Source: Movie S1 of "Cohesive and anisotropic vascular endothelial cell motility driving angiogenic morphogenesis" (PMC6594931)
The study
The authors culture rectangular pieces of mouse thoracic aorta in type I collagen gel with VEGF added uniformly to the medium. Endothelial cells form a sheet around the explant, and multicellular branches sprout from it. They track single cells and combine the data with mathematical modelling.

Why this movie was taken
It is the representative example of the automated tracking of individual endothelial nuclei in one branch of an untreated explant from C57BL/6-type mice. Nuclei are labelled live with the dye SYTO 16, shown in grey; the authors describe it as selective for endothelial nuclei here. Red points mark tracked nuclear positions and coloured lines their trajectories. Single panel, confocal fluorescence, 10x objective. The branch axis runs roughly left to right; the basal sheet side appears to be at the left, but nothing in the frames labels it. Images were taken every 3 or 5 min over about 36 h; which interval applies here is not stated. No clock or scale bar. Which numbered branch this is is not stated.

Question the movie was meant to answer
How do individual endothelial cells move within a branch over time, relative to the branch and to one another?

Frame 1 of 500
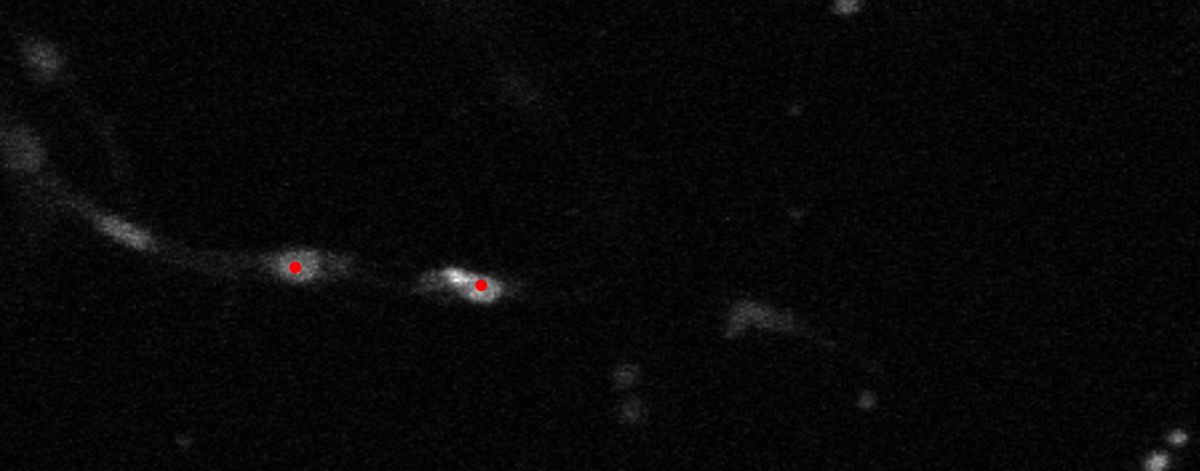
This is a young angiogenic sprout: endothelial cells from a piece of mouse aorta have left the sheet around the explant and are invading type I collagen in single file. In other sprouting systems, VEGF drives migration through VEGFR2, a tip cell pulls on and remodels the matrix, and the followers stay joined to it by VE-cadherin junctions. Those cells need not keep their order, since they can overtake one another and swap the tip position. Here VEGF is uniform in the medium, so the added factor supplies no imposed gradient, and direction probably comes from the branch itself, the matrix and local VEGF depletion. Tracking the SYTO 16-labelled nuclei tests whether cells advance as a fixed train or move independently, even backward.

At the start the branch is thin and sparsely populated. Several nuclei are strung along one curved strand, most stretched along its axis as expected of cells confined in a narrow cord, with faint dye between them suggesting continuous cell bodies. Two are tracked so far. A dimmer, untracked nucleus lies ahead across a gap, trailing a faint process distally; it may be the tip cell, partly out of focus, or a separate cell. The small round bodies off the branch are probably isolated or dying cells. No motion can be judged yet.

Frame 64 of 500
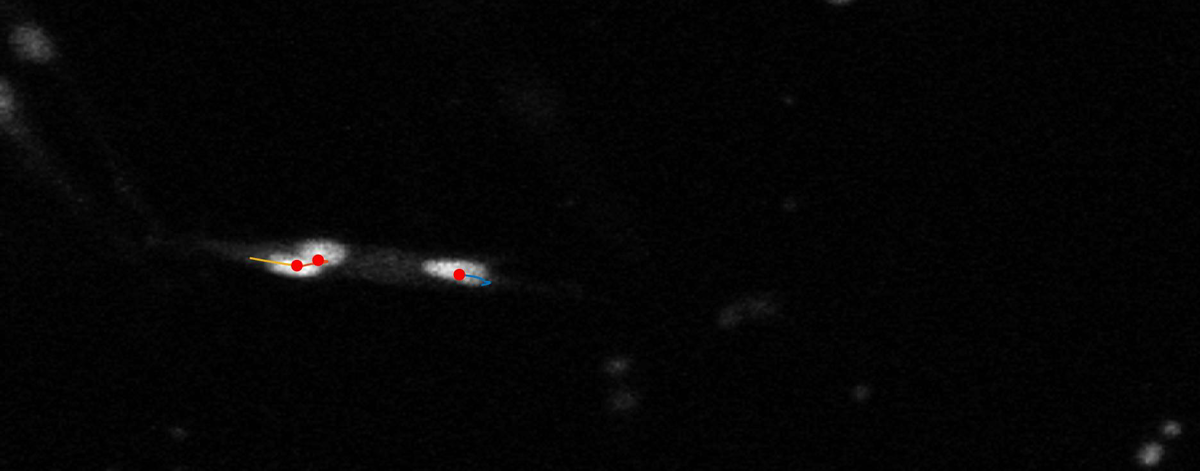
The endothelial cells are moving independently, and the branch is compacting rather than advancing as a train. The rearmost cell of the strand, untracked at first, runs distally, fastest early on. It slows as it closes on its neighbour, until their nuclei lie partly side by side without yet changing order. That neighbour creeps forward, then stalls or slips back slightly. The lead nucleus holds its place, then turns back late, by more than the small drift of the surrounding bodies.

The lead cell still has a faint process ahead of its nucleus, so the reversal may be the nucleus sliding within an anchored cell or the whole cell retreating. The follower's slowing could reflect crowding or contact. Behind it the strand has thinned to two faint processes, and a more basal nucleus leaves the field, with one reappearing at the edge later, so resupply is uncertain.

The dim body ahead has not advanced and has faded, so the lead tracked cell is now the likelier tip.

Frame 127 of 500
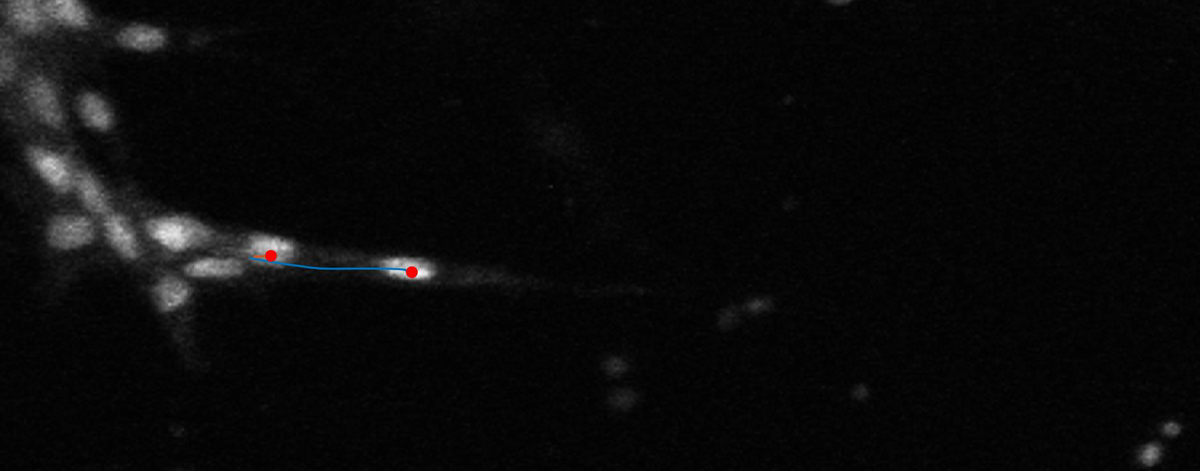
The cells are now changing places, so this sprout does not have a fixed leader. The former rearmost cell slips past its neighbour and then past the leader, taking the front position. It advances quickly at first, then nearly stalls once ahead. The displaced leader and the other neighbour keep sliding basally until both are back at the base, while an incoming cell moves distally past the pair and takes second place. What I called compaction was largely the approach to this overtaking.

The off-branch bodies stay put, so gel drift cannot explain the reversals. In other sprouts, VEGFR2–Notch signalling and unequal VE-cadherin adhesion allow such exchanges (PMC4961802), though models produce overtaking even without Notch (PMC4654812); neither is visible here.

The foremost nucleus remains behind the original front, although its distal process has lengthened. The dim body ahead shrinks into two small pieces without moving, so it is probably a dying cell. Meanwhile, endothelial nuclei arrive from the basal side and thicken the strand's base, resolving the doubt about resupply. One basal cell there points a process sideways, perhaps starting a side branch. This influx is probably mainly migration, as no division is evident.

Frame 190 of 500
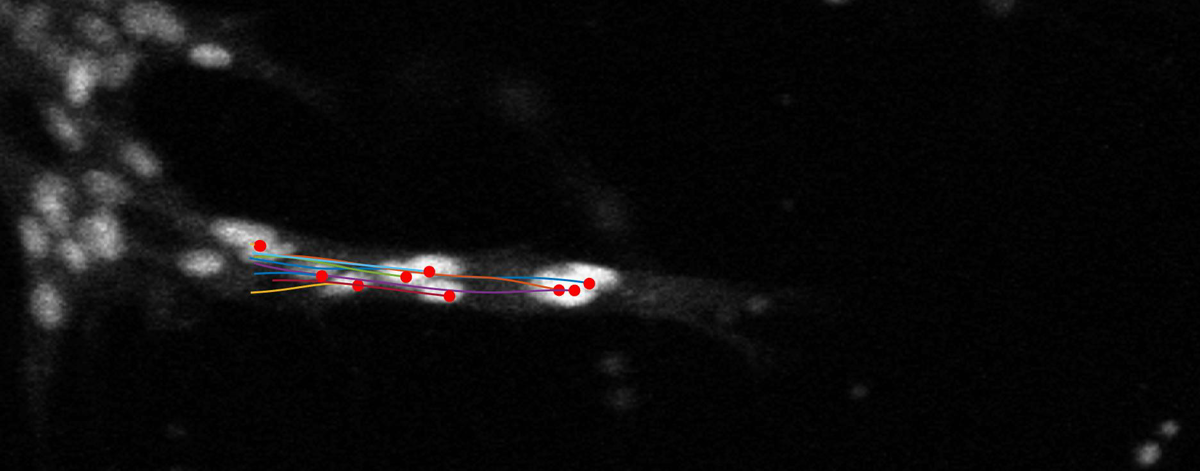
The sprout has switched from exchanging places to growing outward: its endothelial cells now nearly all move distally, though at different speeds. The front cell, almost stalled, picks up pace and then slows again. The cell behind it starts faster and closes the gap, and a third, faster still, draws level with them and may just have passed the second, although their nuclei overlap too much to be sure of the order. The pack forms by catching up, not by moving as a train.

More cells stream in from the base, so the cord becomes two or three nuclei wide (the tracked count exaggerates this, since tracks begin partway along). Ahead of the nuclei, the single process has become a broad one that forks, probably protrusions from more than one cell. Crowding from behind or the wider tip could have restarted the leader.

The suspected side branch did not develop; that cell apparently joined the base. In the sheet, two nuclei probably divide, one early and one midway. Each condenses brightly and leaves a small compact nucleus that swells and dims to an ordinary one within roughly ten frames, as a daughter would and a dying nucleus would not. The sisters lie at or beyond the field's edge.

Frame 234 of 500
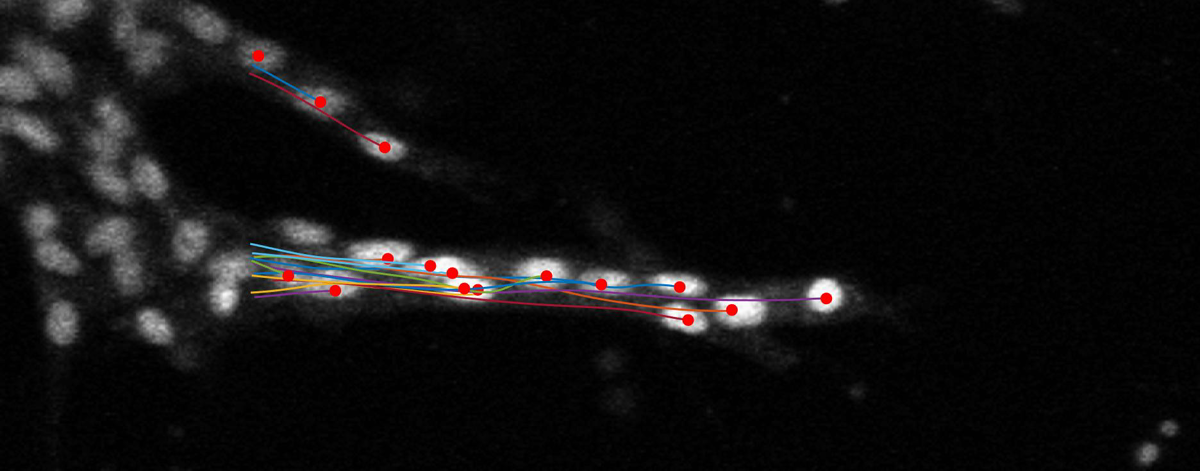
The sprout keeps elongating, but through a new turnover at its tip. The third cell that had drawn level takes the lead and runs ahead, quickly at first and then slowing. The old leader still creeps distally but is the slowest of the front group, so two more followers pass it and it drops to about fourth. The tight pack was therefore a passing encounter that disperses through unequal speeds, with no reversal needed.

The new lead nucleus moves faster than the visible end of the distal process, so it is largely filling a path already opened. Cells are probably using that matrix tunnel while protrusion sets the slower pace of invasion; one arm of the fork remains faint and without a nucleus.

Sheet cells slide along the curved margin into the base and sustain the influx. Nearby, a second sprout advances steadily with three nuclei in single file, its leader unchanged so far, perhaps because it is too sparse for overtaking.

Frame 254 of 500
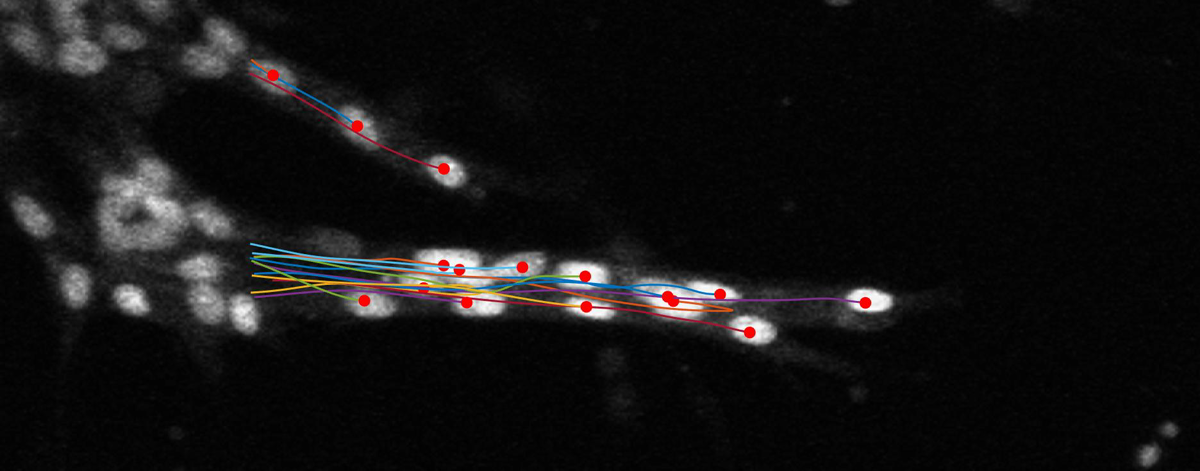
The main sprout keeps elongating, but its cells are reversing again, so dispersal of the pack does involve retreat as well as unequal speed. The leader advances steadily, and its distal process now extends at least as far as its nucleus moves: protrusion and cell body travel together and widen the gap behind. The second nucleus turns back early and slides basally at a nearly constant pace while two followers pass it; identity is slightly uncertain where nuclei overlap, but some nucleus clearly retreats. Further back, a mid-cord cell also turns and moves basally past advancing neighbours, so reversal is not confined to the tip. One of the followers at the front bends into the lower arm of the fork, whose process has lengthened, so this arm may become a true branch.

The neighbouring sprout's front two cells keep their order and outpace the main leader. Its third nucleus slips back to the base before a nucleus, the same or a replacement, enters again.

In the sheet, several nuclei converge into a ring around a dark centre, probably crowded cells around a gap; a lumen is possible but unproven.

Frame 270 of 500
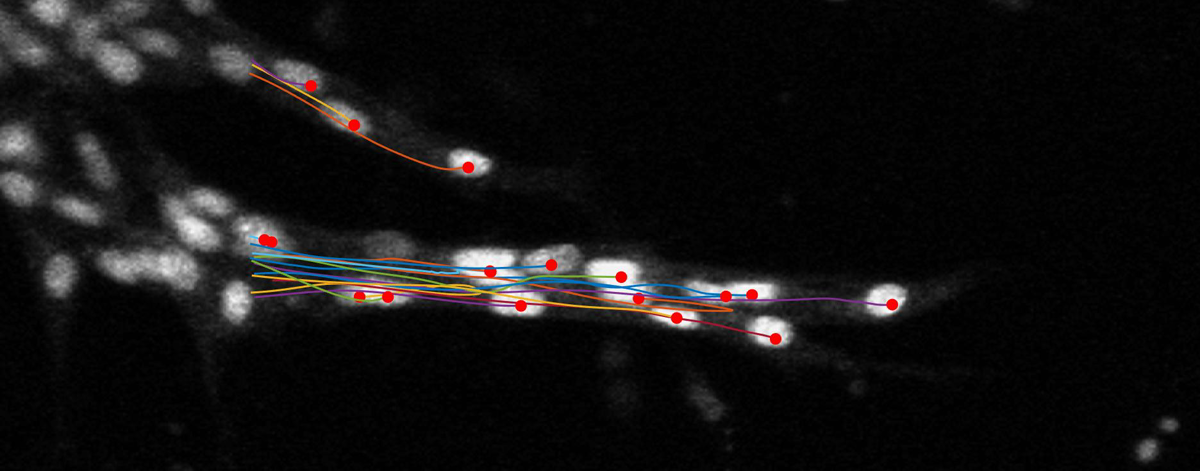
The main sprout is splitting into two leading fronts while mixing continues behind them. The leader and the cell in the lower arm advance steadily at similar speeds. The lower arm's process lengthens far more than its nucleus moves and the leader's process curves the other way, strengthening the case for a true branch, with two cells probably opening separate matrix paths.

Behind them, the earlier retreating cell continues basally while the fastest follower runs along the lower margin, passes it and closes on the lower-arm cell. The mid-cord retreater also continues basally, more than twice as fast as either leader advances, and slides past an oncoming cell. A granular body appears under the cord's lower margin and moves off into the gel, probably a different, solitary cell.

In the neighbouring sprout, the leader advances, the second cell stalls and the third closes up. Order holds, but speeds do not.

The ring was a transient crowd rather than a stable lumen: it opens early and disperses. Some of its nuclei feed into the sprout base while one elongated nucleus separates back into the sheet.

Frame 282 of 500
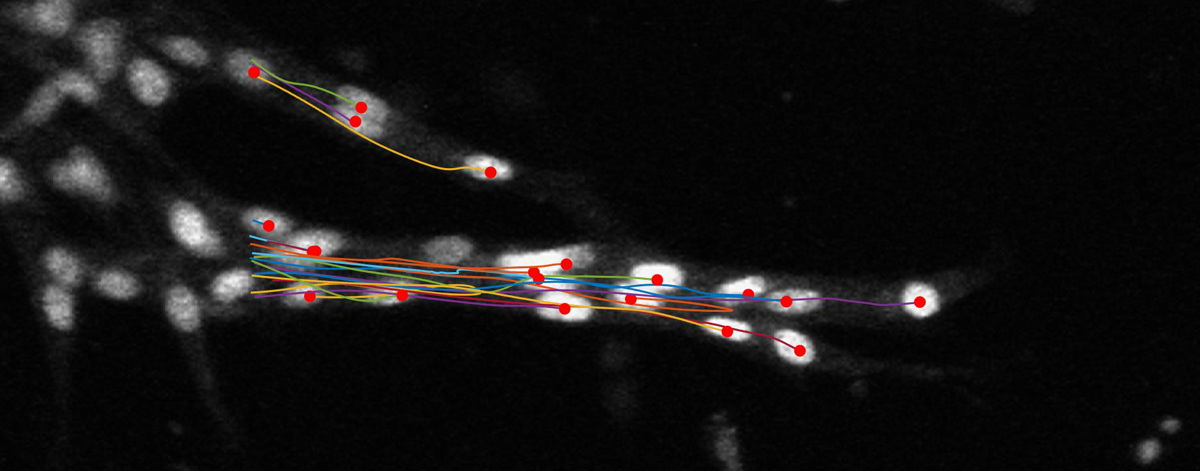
Overtaking now reaches the neighbouring sprout, so a thin, sparse branch can reorder too. Its third cell advances steadily while the second stays stalled; they come side by side and the third just noses ahead at the end. This weakens my idea that sparseness preserved order there. Its leader remains in front, and a faint process ahead of it bends toward the main sprout. That could precede an anastomosis, but contact is not shown.

In the main sprout, both leading fronts keep advancing at similar speeds, while the follower in the lower arm moves about twice as fast and closes in. Behind the leader, one nucleus probably passes a nearly stationary one, since an even speed fits this better than a swap of motion. The first retreater has almost stopped, yet the mid-cord one, now nearer the base, moves back steadily as its neighbour advances, so direction is probably set cell by cell. The base crowd likewise divides: some nuclei withdraw into the sheet while another enters the sprout.

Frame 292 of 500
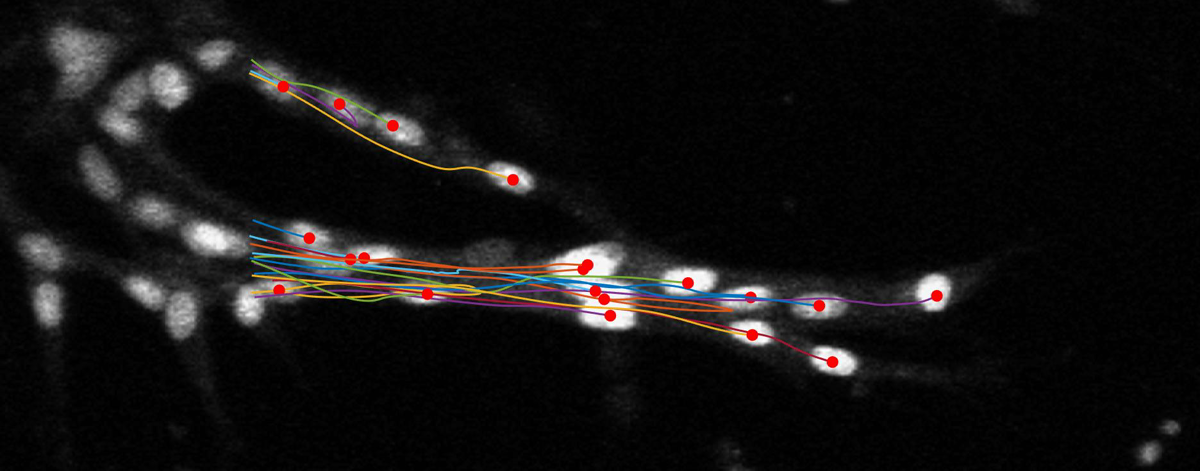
The two sprouts keep reordering by opposing movements. In the neighbouring sprout, the overtake is now clear: the third cell advances into second place while the cell it passed turns from stalling to retreating, and a fourth nucleus enters behind them. The leader's faint process now seems to reach the main sprout's margin, which makes anastomosis more plausible, although overlap in depth could mimic contact.

In the main sprout, the earlier retreater moves basally again, so its stop was a pause. It runs into at least three advancing nuclei, which bunch across the cord without halting, so cells can evidently slide past one another even when crowded. Nearer the base, the cell that turned back in mid-cord keeps retreating while its neighbours advance.

The lower-arm leader now moves about twice as fast as the main leader, and its follower no longer gains on it. This arm is therefore probably invading on its own. Sheet nuclei file along the curved margin between the sprouts, sustaining supply to the main base.

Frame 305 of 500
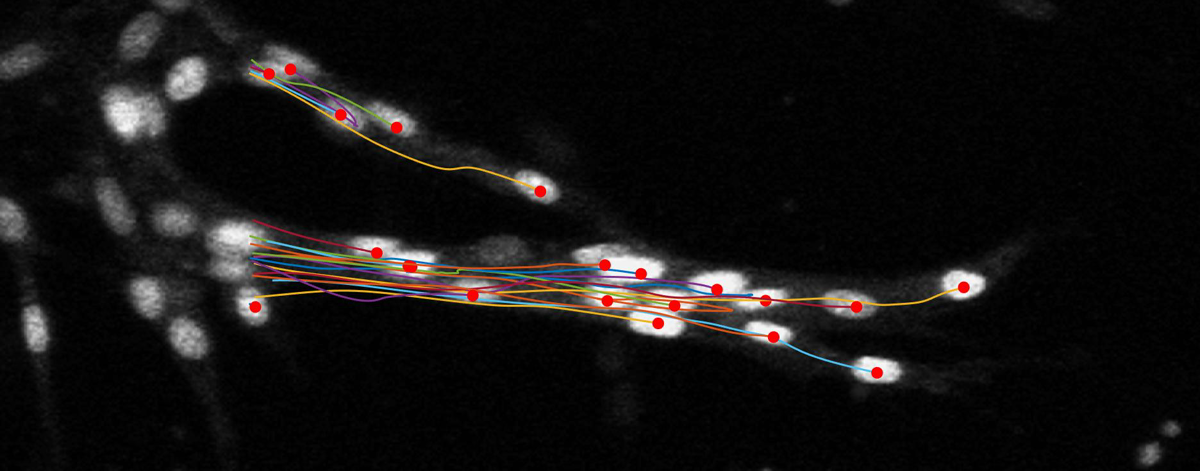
The neighbouring sprout now reorders from both ends of its cord. Its retreating cell keeps moving basally while the cell behind it advances; they slide past each other on opposite sides of the narrow cord and swap order, and another nucleus then enters at the base. The cell now second stalls in its turn, so stalling is not fixed to one individual. The leader advances along the faint process reaching toward the main sprout, but a junction there is still unproven.

In the main sprout, the bunch disperses because its cells move at unequal speeds. The probable retreater stops and then creeps distally as a neighbour, the fastest cell in the cord, leaves it behind. The main leader's follower gains on it, while the lower-arm leader outpaces both its own follower and the main leader. The main leader's process lengthens and curves further from that arm, supporting separate invasion paths.

At the base, the cell that turned back in mid-cord leaves the cord for the sheet beside an incoming cell, completing a long reversal, while a recent entrant runs distally almost as fast as the quickest mid-cord cell. Exchange with the sheet therefore runs both ways.

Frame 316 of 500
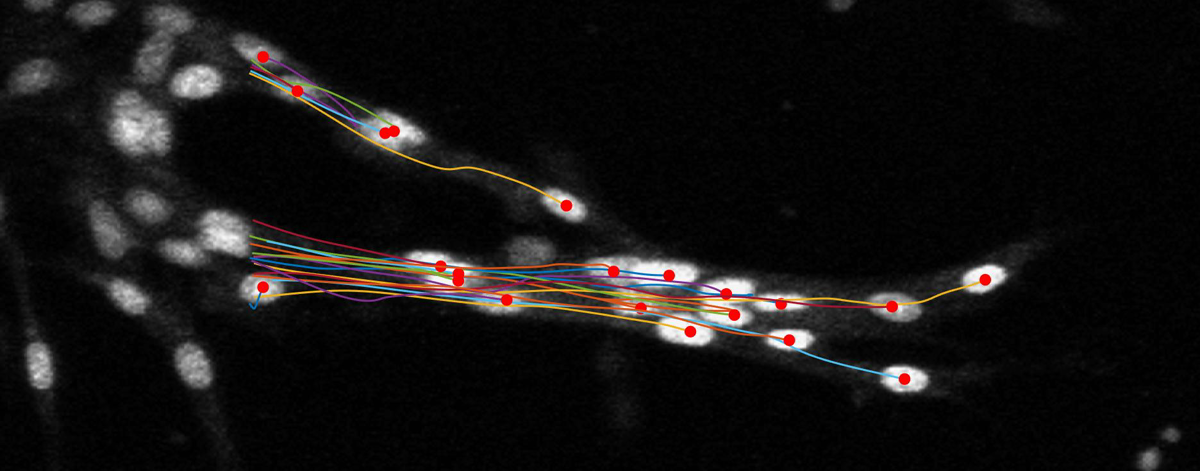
The main sprout returns to almost entirely distal movement: every endothelial nucleus I can follow in its cord ends further forward, so the retreats there have paused. Speeds still differ several-fold, and that alone reshuffles the cells. One mid-cord nucleus advances steadily and edges past a neighbour that barely moves, while the fastest recent entrant closes on the overlapping pair ahead. The main leader's follower keeps gaining, whereas the lower-arm leader pulls away from its own follower. Crowding therefore does not impose a common pace; each cell probably sets its own traction and polarity.

The neighbouring sprout still mixes by opposing movement. Its retreater slides back toward the sheet as the newest entrant passes it early on. Further out, the third cell moves steadily and catches the stalled second, but has not overtaken it. The leader advances unchallenged.

At the main base, one cell turns into the cord while the returned mid-cord cell withdraws deeper into the sheet, so supply is still selective, cell by cell.

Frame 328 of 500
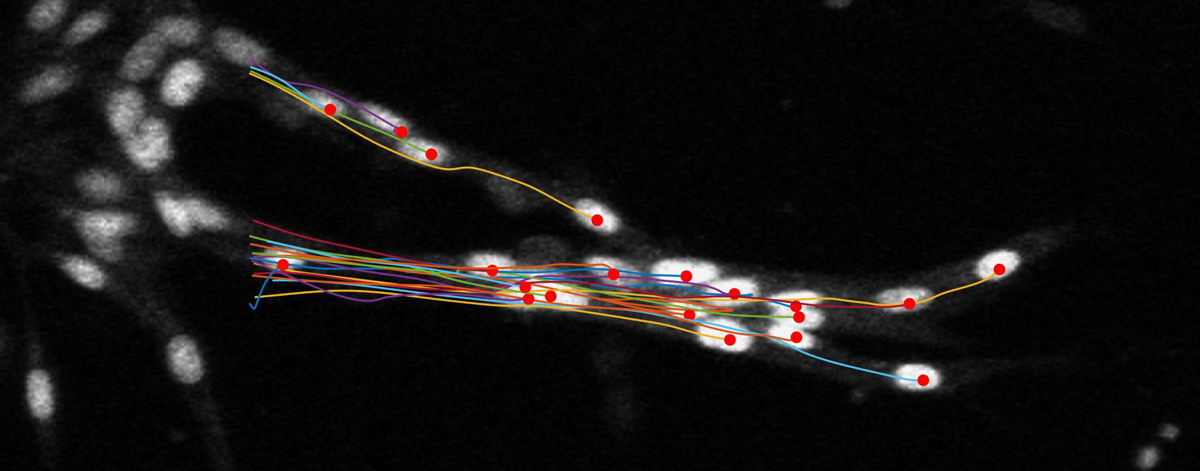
The main sprout keeps moving distally, and unequal speed alone goes on reordering it. In the rear bunch, one endothelial cell separates from the pair it overlapped and passes the slow nucleus ahead, while another mid-cord nucleus does not move at all. Further out, a fast cell runs up to the fork and draws level with two slow ones, just ahead of them, so three nuclei now stand abreast there. The two front cells barely advance by comparison, and the lower-arm leader has slowed to about the main leader's pace. Cells therefore probably pile up where the opened path narrows and invasion limits speed.

In the neighbouring sprout, the third cell completes its overtake into second place, and the retreater exits into the sheet. The leader advances unchallenged.

At the main base, one cell turns fully into the cord while bright nuclei beside the entrance slide back into the sheet. A large body there resolves into two nuclei without visible condensation, suggesting overlapping cells rather than division.

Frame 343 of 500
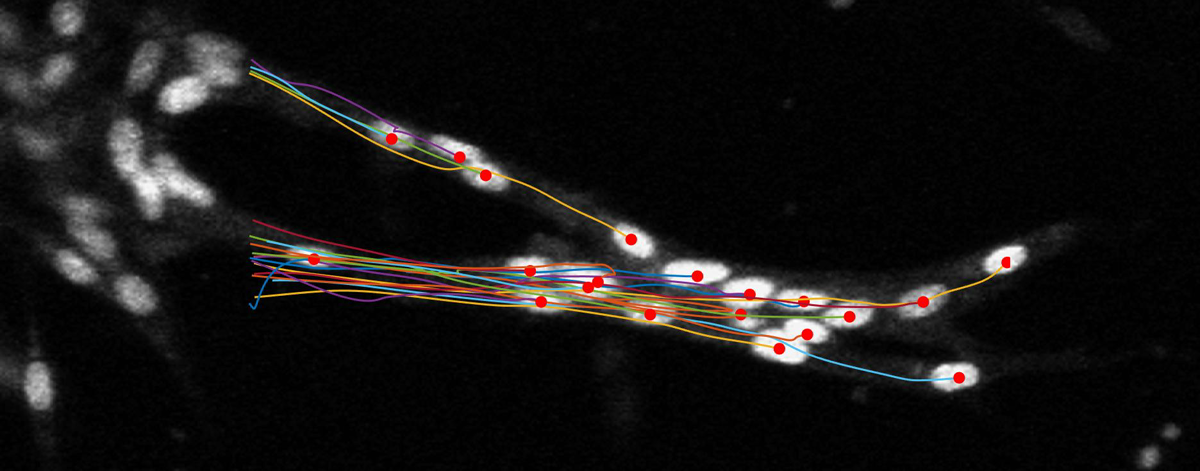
The endothelial cells break the pile-up behind the fork without waiting for the main leader. That leader almost stops, while one of the three cells abreast runs out ahead of the other two, and the lower-arm leader speeds up again with a follower gaining on it. A slow front therefore does not set everyone's pace; those left behind were probably limited by their own motility as much as by narrow matrix.

In mid-cord, retreat resumes. The nucleus that had not moved begins to slide basally, mostly late, as the fastest cell in the cord passes it and another advances to meet it.

The neighbouring sprout now moves as an ordered file. All four cells advance, even the formerly stalled one, and the three followers outpace their leader, whose nucleus comes close to the main cord without proven fusion.

Supply appears to thin: no clear new entrants follow the followers or the last basal cell of the main cord. Sheet nuclei instead slide along the margin and overlap a pair withdrawing at the main entrance, while a cell in a third process retreats steadily into the sheet.

